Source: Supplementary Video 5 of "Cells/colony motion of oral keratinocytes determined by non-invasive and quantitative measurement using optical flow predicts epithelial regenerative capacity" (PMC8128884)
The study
The authors grow human oral mucosa keratinocytes from patient tissue samples as a flat monolayer, film them without labels, and measure the motion of cells and colonies with an optical flow algorithm. They ask whether such a measurement could serve as a non-invasive quality check before the cells are used to make tissue-engineered oral mucosa.

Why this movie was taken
It is the representative raw recording, before optical flow is applied, so no displacement vectors are drawn. The cells are first-passage (p1) keratinocytes at about 50% confluence at the start; the text links this video to the example image of the standard imaging protocol, though its own caption does not name the culture condition. Single panel, phase contrast, no fluorescent marker, full-screen field with a ×4 objective. One frame every 8 min for 4 h, 31 frames in total. Scale bar 100 µm (printed at lower right); no clock is printed.

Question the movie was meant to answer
How do individual cells and colonies behave over 4 h, how much do they move, and does the area they cover change?

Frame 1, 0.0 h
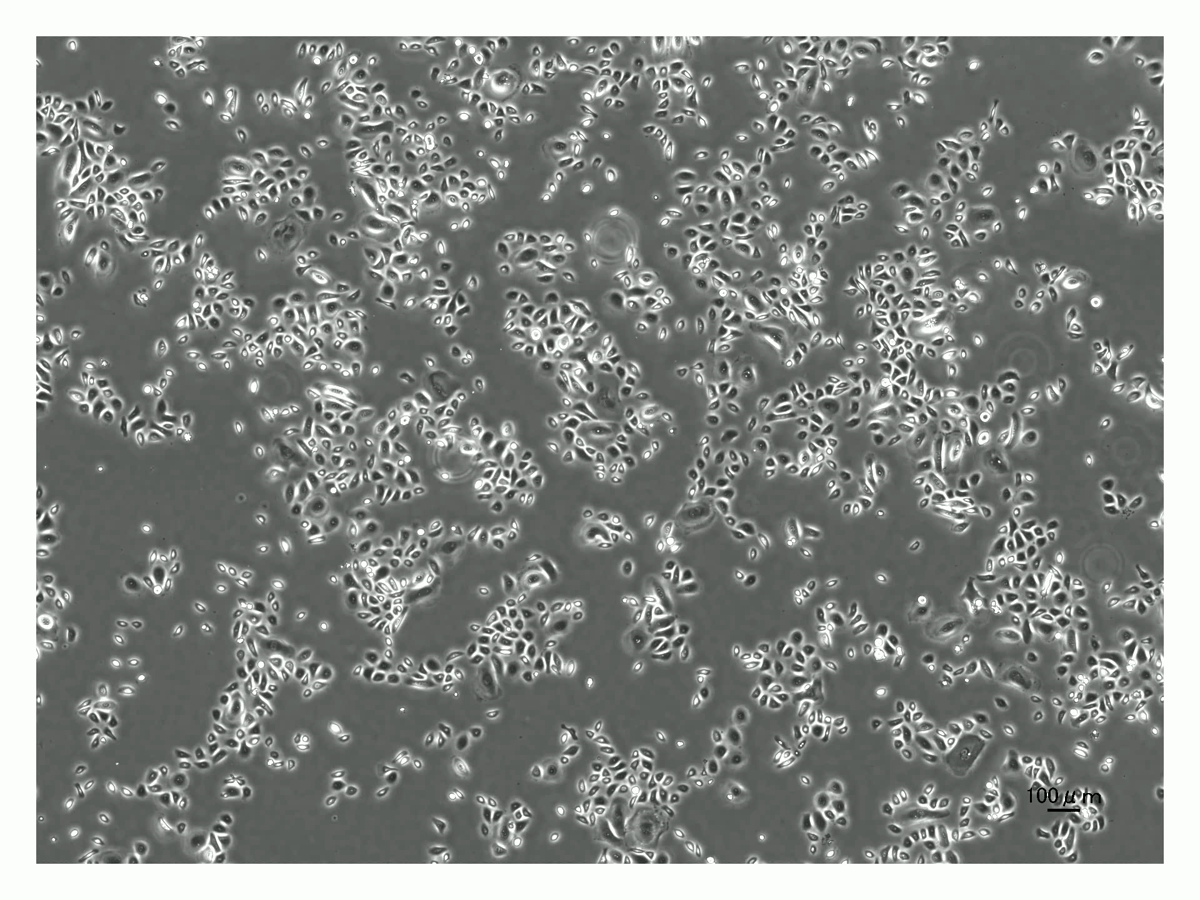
These keratinocytes come from the stratified lining of the mouth, where basal cells divide on a basement membrane and their daughters enlarge, flatten and move up as they differentiate. Plated on plastic at first passage, the proliferative cells instead spread as a monolayer. Each one crawls by pushing out actin-driven lamellipodia and gripping the substrate through integrins, while cadherin junctions and desmosomes, both calcium-dependent, decide how tightly it is tied to its neighbours. Colonies can therefore grow by division, spread by migration, or simply rearrange. The film asks how much motion this population generates in 4 h, and whether it gains ground, as a possible sign of cell quality.

At the start the cells occupy roughly half the surface, in irregular, partly connected colonies with solitary cells in the gaps. Most are small and compact, the look of proliferative, basal-like cells. Bright phase halos outline individual cells even inside colonies, so contacts appear loose, probably because the medium is low in calcium. A few much larger, flat, granular cells sit among them and are probably differentiating. Scattered bright, rounded cells could be dividing, weakly attached or dying; one frame cannot separate these, nor show who is moving.

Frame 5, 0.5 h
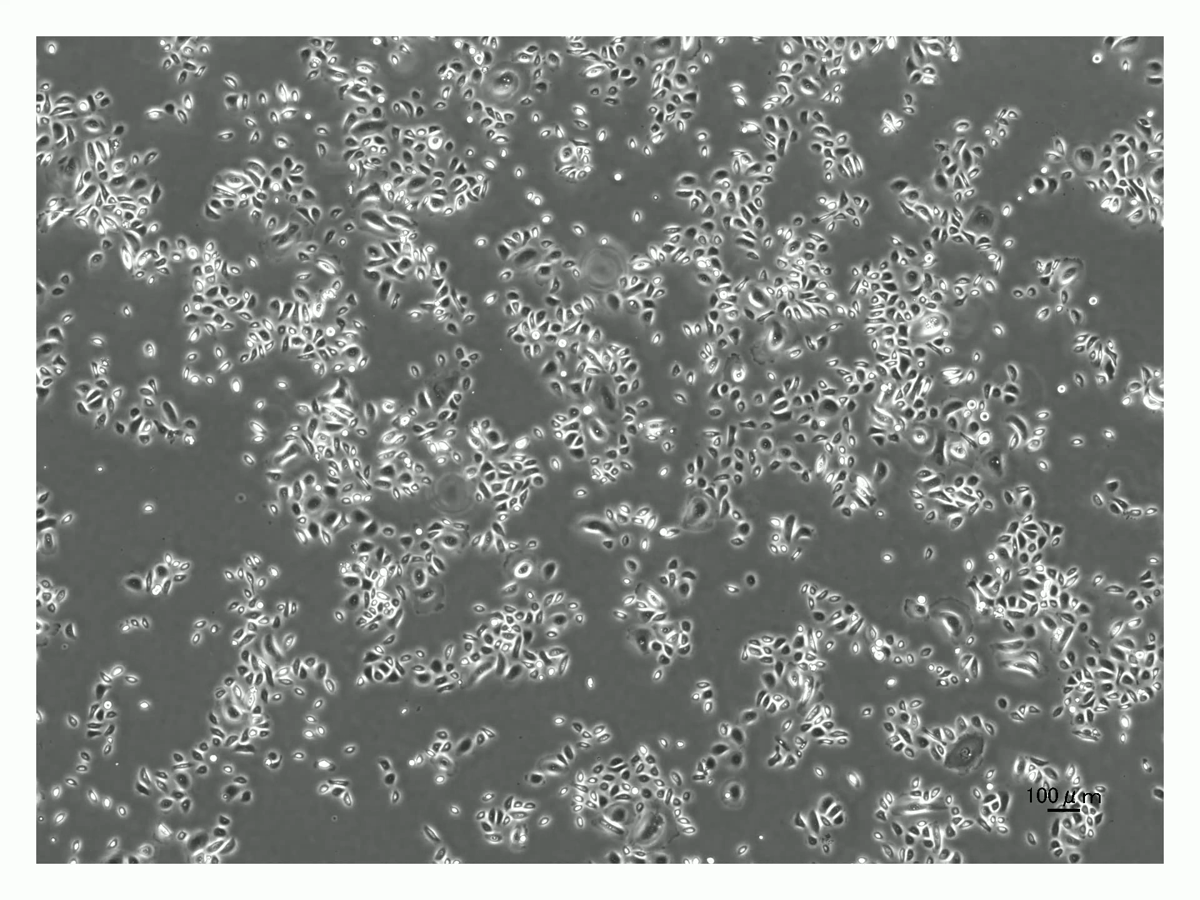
The small keratinocytes are crawling actively and largely as individuals, fastest when alone. Solitary cells cover about 95 µm per hour, so within half an hour many have moved a cell length or more; cells packed among many neighbours move at roughly a third of that speed. Colonies still rearrange inside outlines that remain recognisable. This supports the earlier reading of loose contacts: junctions brake the cells, but lamellipodial traction probably outpulls weak cadherin bonds, so cells slide past one another rather than advancing as a sheet. Motion also differs by cell type. Several large, flat cells, including the granular one near the scale bar, stay almost in place.

Near the upper centre, a scattered group draws in around a larger cell and becomes a compact, bright cluster, most of it within the first 20 min. Random encounters followed by adhesion, or pulling through existing contacts, could explain this. Elsewhere cells leave fraying colony edges, and a rounded cell cleaves in two, so some of the bright round cells are in mitosis. Total coverage is not visibly different: motility so far means rearrangement rather than expansion.

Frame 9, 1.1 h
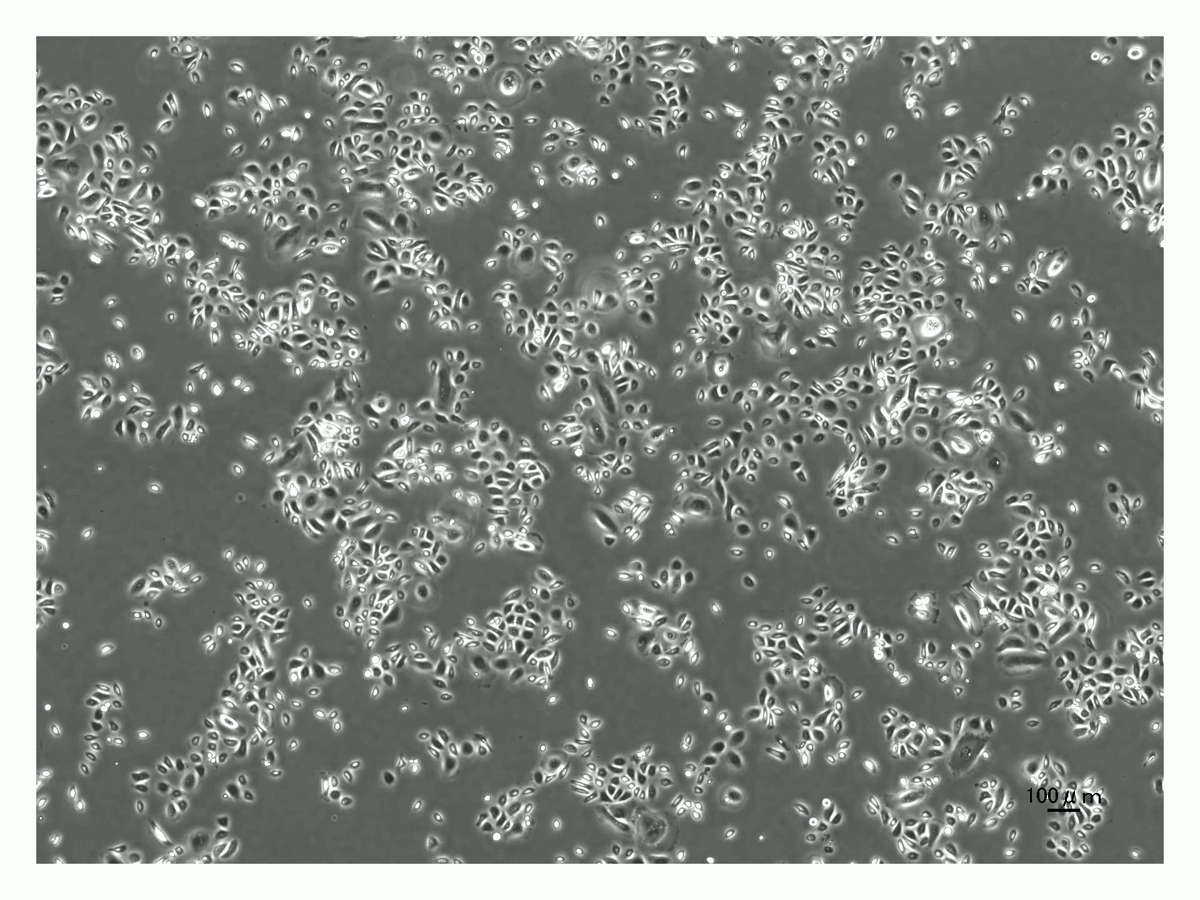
The small keratinocytes keep rearranging rather than expanding their territory, and some attachments look reversible. In the group near the upper centre, the upper cells have let go and spread apart, yet a core of small, bright cells stays packed against the larger cell. Such partial holding and letting go fits weak cadherin contacts; related oral keratinocyte cultures are grown in only 0.06 mM calcium (PMC10392064), although the medium here is not stated.

Not all large cells stay put. One below the central colony, contracted and bright inside a thin ragged skirt, crawls about 70 µm in half an hour and reaches the colony's lower tip, faster than many small cells. Others change shape in place: the granular cell above the central colony narrows to a column, and the one near the scale bar lengthens, through their own actomyosin contraction or pulling by neighbours.

The culture is also dividing. Several rounded cells cleave in this interval; one toward the right side, round since the first frame, splits at 0.9 h, and its daughters then start to bleb and flatten. Total coverage shows no clear change.

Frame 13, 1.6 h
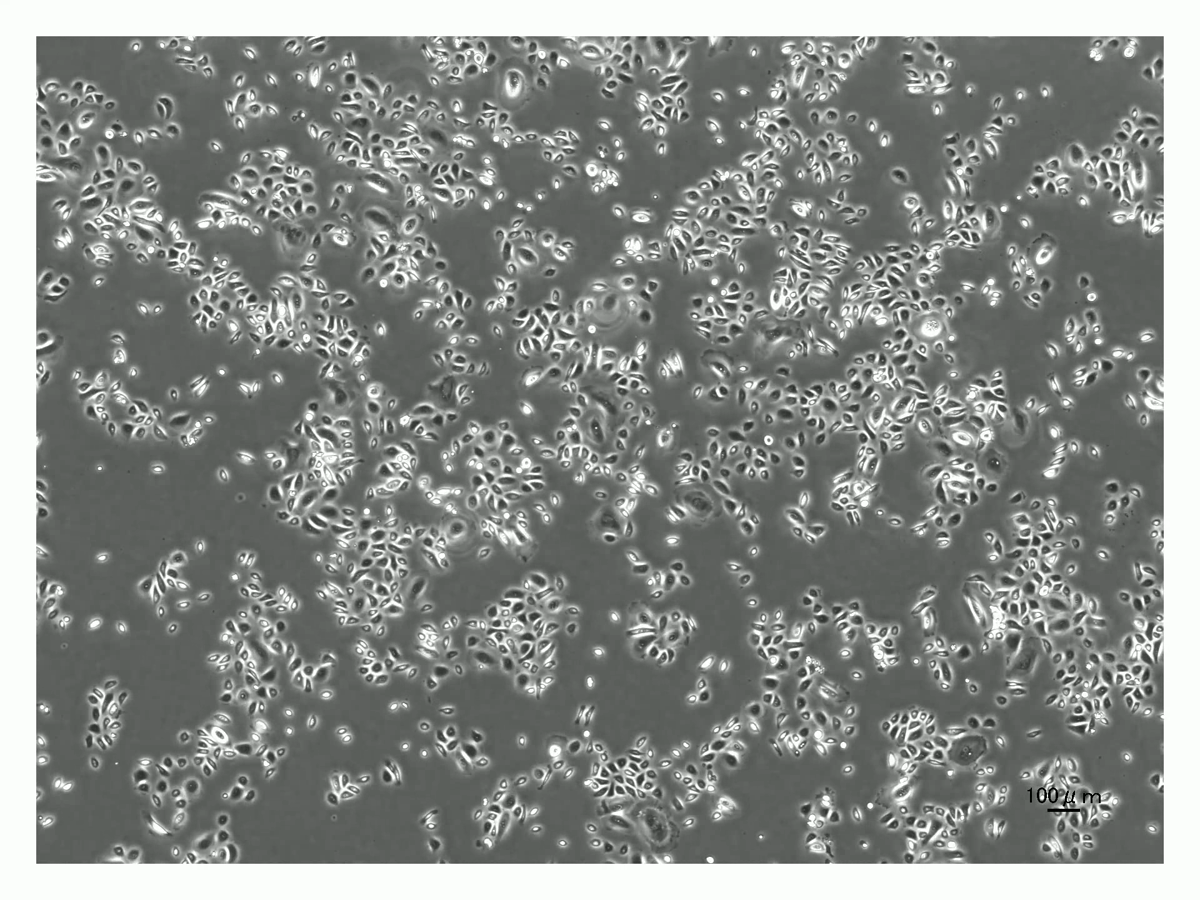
The large, flat keratinocytes change shape reversibly, mostly without travelling far, while the small cells keep crawling around them. The granular cell above the central colony, which had narrowed to a column, shortens into a compact shape by 1.6 h as nearby small cells regroup. The cell near the scale bar loses its earlier elongation, and a long, spindle-shaped cell to the right of the central colony broadens. Changing actomyosin tension, with adhesions released at some edges and kept at others, could do this; shifting pulls from passing neighbours are an alternative. At the upper centre, the larger cell rounds and brightens while its bunch of small cells stays attached.

Mitosis and probable death now separate among the rounded cells. A cell beside the upper-centre group, round and nearly motionless from 0.3 to 1.3 h, becomes two that join the group by 1.6 h. Another in the upper left, round since the start, breaks into a small bright body with dark blebs and does not re-spread, as expected of a dying cell.

Below the middle of the field, a straggling group gathers into a rounded cluster. Total coverage stays without a clear change.

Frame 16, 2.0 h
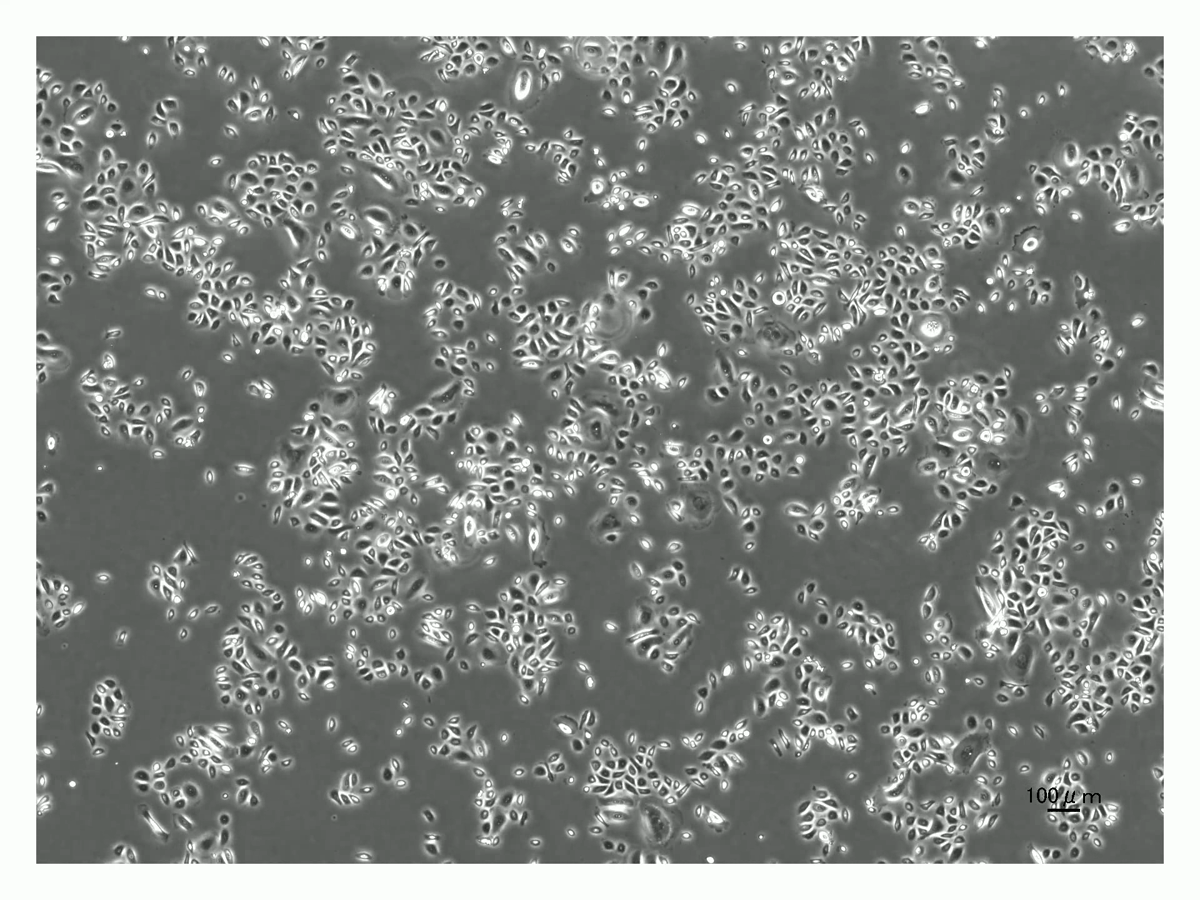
Several large keratinocytes are pulling in and thickening, which suggests their adhesion and tension are changing while the small cells keep mixing. At the foot of the central colony, a broad cell becomes a narrow, strongly refractile body with a dark, ragged tail, probably membrane or retraction fibres left as its edge let go. Actomyosin contraction outpulling integrin adhesions would do this. It could precede relocation or detachment; the elongated outline argues against mitotic rounding.

Beside it, a large granular cell that lay flat at 1.6 h also draws in, becoming a narrow, bright oval by 2.0 h. The larger cell of the upper-centre group stays rounded inside a ragged skirt, with its attendant small cells somewhat more spread out. The granular cell above the central colony stretches again, now into a slanted spindle.

Among the small cells, more rounded ones cleave into pairs that flatten within tens of minutes, so proliferation continues alongside crawling. Small cells partly bridge the gap between the central colony and its left neighbour, while the rounded cluster below mid-field opens up. Overall coverage still shows no clear change.

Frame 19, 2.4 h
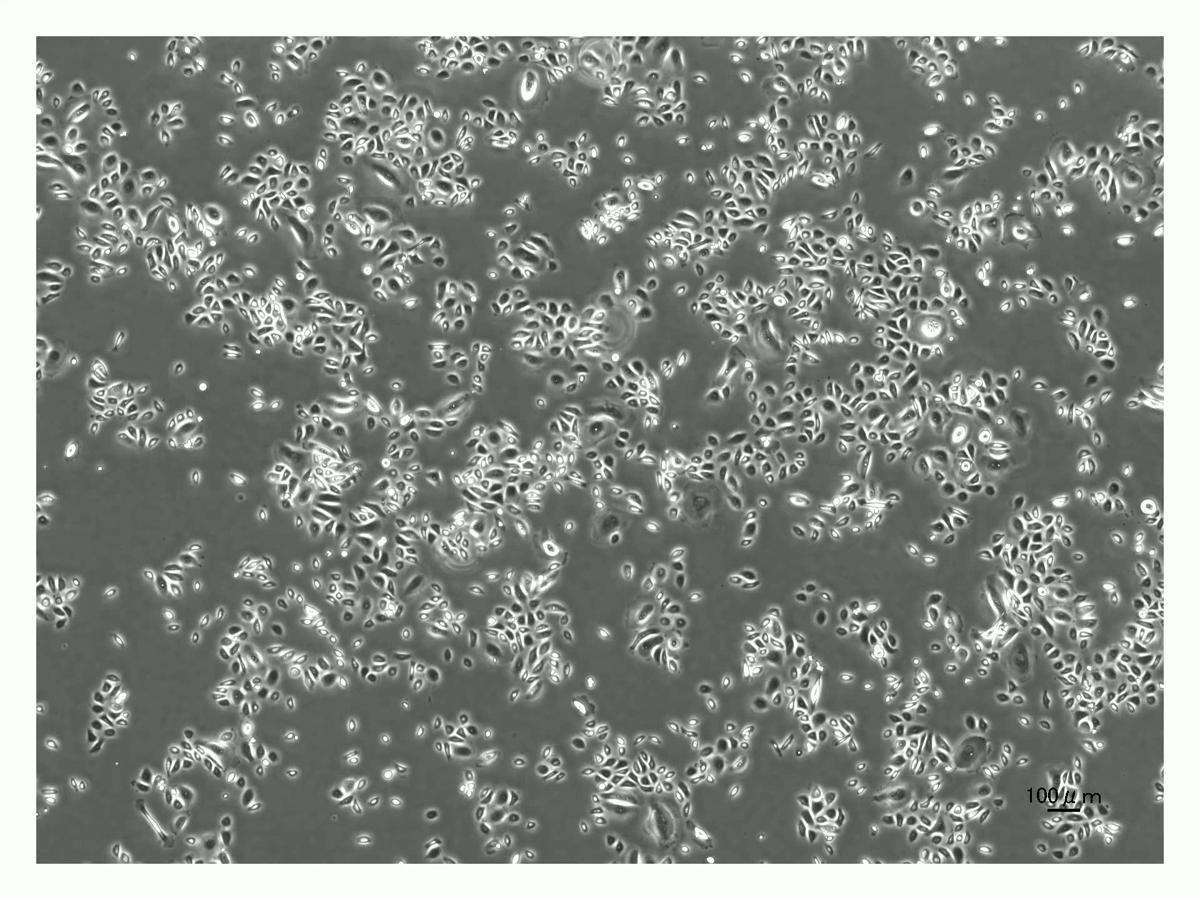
The large keratinocytes' thickening is proving reversible: cells that pulled in can move on or flatten again. The contracted cell at the foot of the central colony does not float away. It shortens into a plump oval by 2.3 h and shifts roughly 60 µm by 2.4 h, toward the colony below, so relocation now fits better than detachment. Beside it, the large granular cell loses its strong halo and spreads back into a flat, granular shape, probably as integrin adhesions re-form. In contrast, the broad granular cell at the top of the left neighbouring colony compresses into a horizontal lens.

The small cells repeat the same give and take. The bunch at the upper centre, which never came fully apart, tightens again into a bright cluster as more cells join. It has travelled with its larger companion, which flattens again about 200 µm from its starting place, so a large cell and its neighbours can migrate as a small unit. Others string out toward the granular spindle-shaped cell, bridging it to the left colony. Total coverage still shows no clear change.

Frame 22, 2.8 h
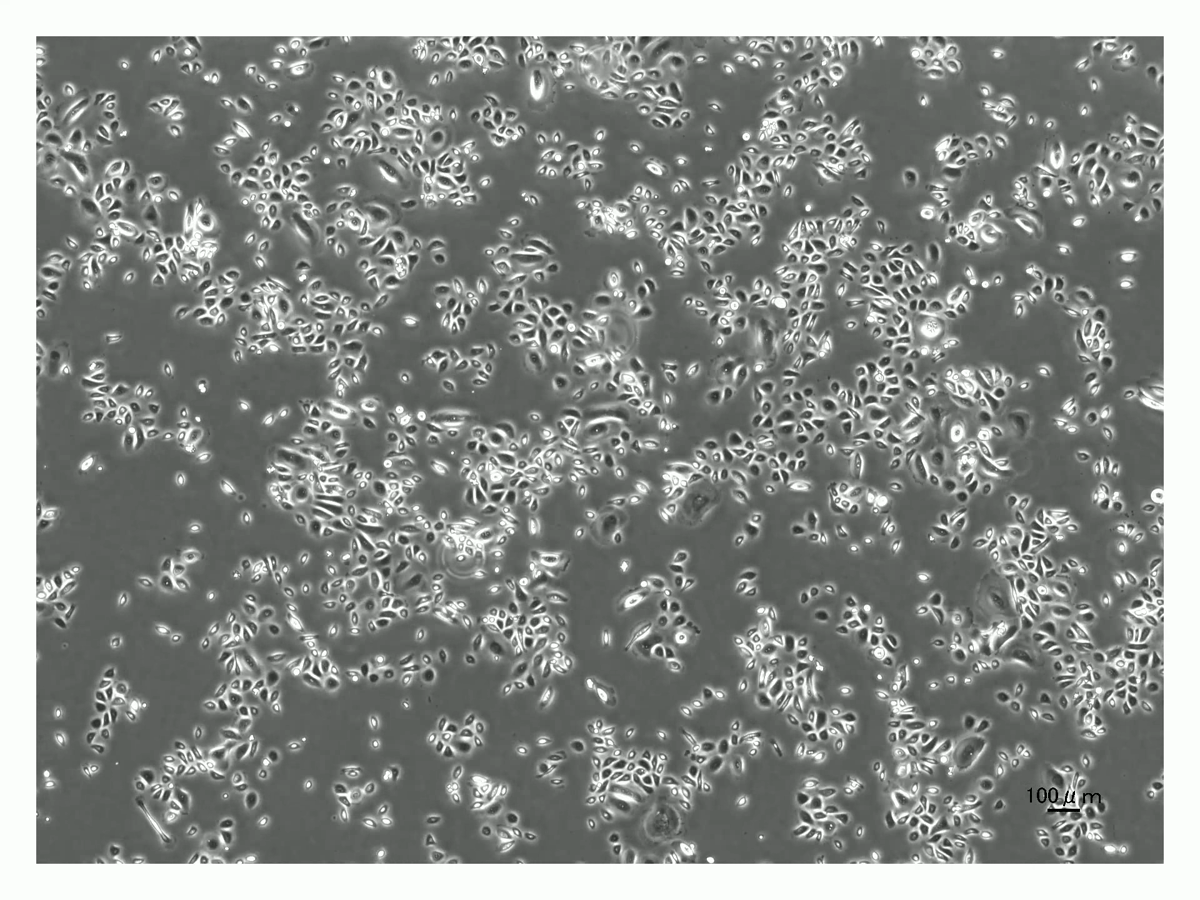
The large keratinocytes keep cycling between contracted and spread states. The cell that left the foot of the central colony was still plump and bright at 2.5 h, then broadens and thins at the edge of the colony below. This makes detachment less likely and suggests that it is re-forming integrin adhesions at its new site. The granular cell above the central colony pivots from slanted to nearly horizontal and slims, as expected if its anchor points or pulling neighbours changed. The one near the scale bar narrows and gains a brighter edge.

Small cells keep trading contacts. At the foot of the central colony they pack into a dense bunch beside the large granular cell, which narrows into a spindle. The upper-centre cluster stays compact, but the string toward the granular cell thins to a few rounded cells, so that bridge was temporary. Two of these have just rounded up from spread shapes and now sit still, as cells do on entering mitosis; weak attachment is the alternative. Elsewhere other rounded cells complete cleavage. Coverage shows no clear change.

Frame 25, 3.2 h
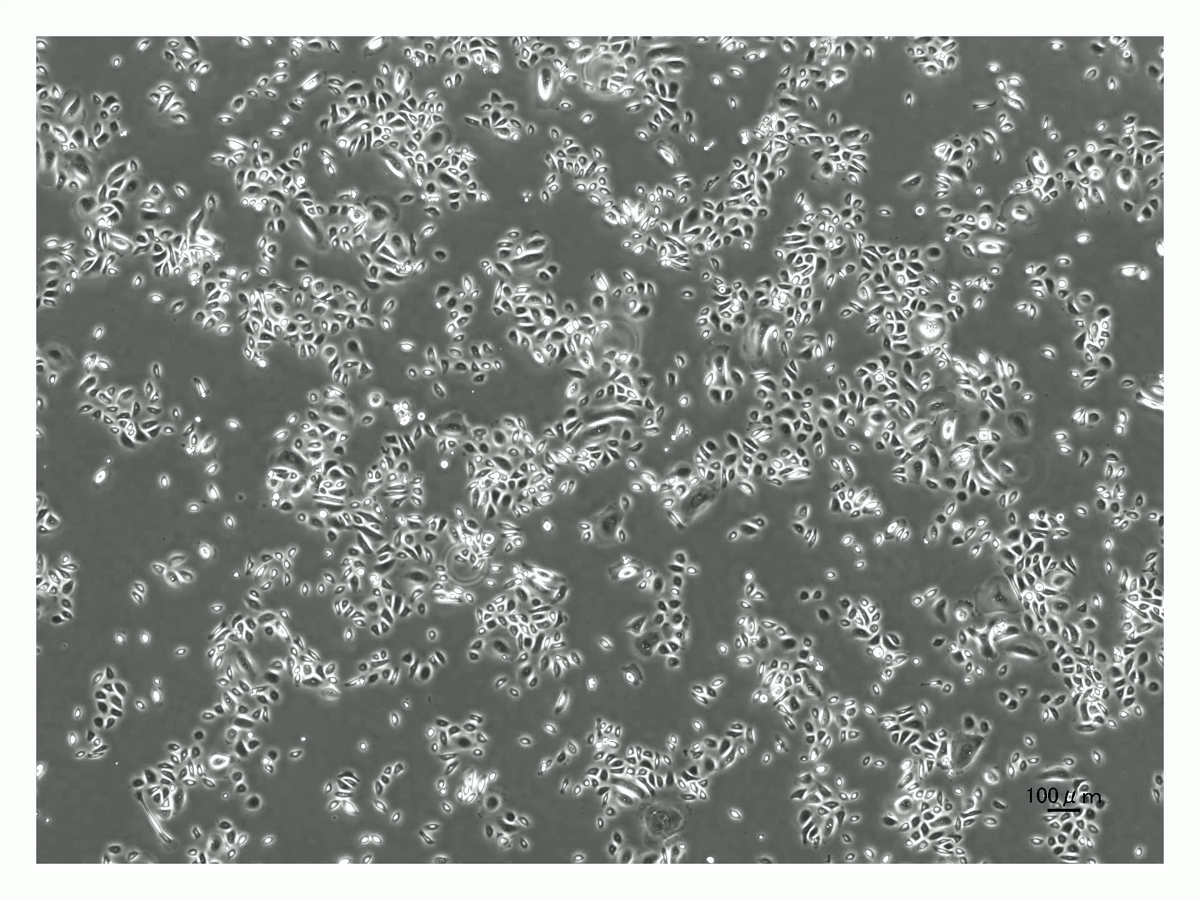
The large keratinocytes continue to switch between contracted and spread states, and several now flatten together. The granular cell above the central colony shortens, and the lens-shaped one atop the left colony widens. Both lose much of their bright edge, as does the cell near the scale bar, so they are probably re-spreading on their integrin adhesions. The relocated cell, which I read as settling, was not stable: it turns bright and elongated again at 2.9 h. At the foot of the central colony, the large granular cell instead rounds up completely into a bright ring by 3.2 h, a shape closer to mitotic rounding than its earlier contraction.

The small cells build new links. Those above the upper-centre cluster string down to it, and others partly fill the gap between the left and central colonies. A clump of bright bodies in that gap comes at least partly from division: one cell that had rounded up there cleaves in two at about 3.1 h beside a bright cell that never moves, while a second round cell waits nearby. Open spaces still remain, so overall coverage shows no clear change.

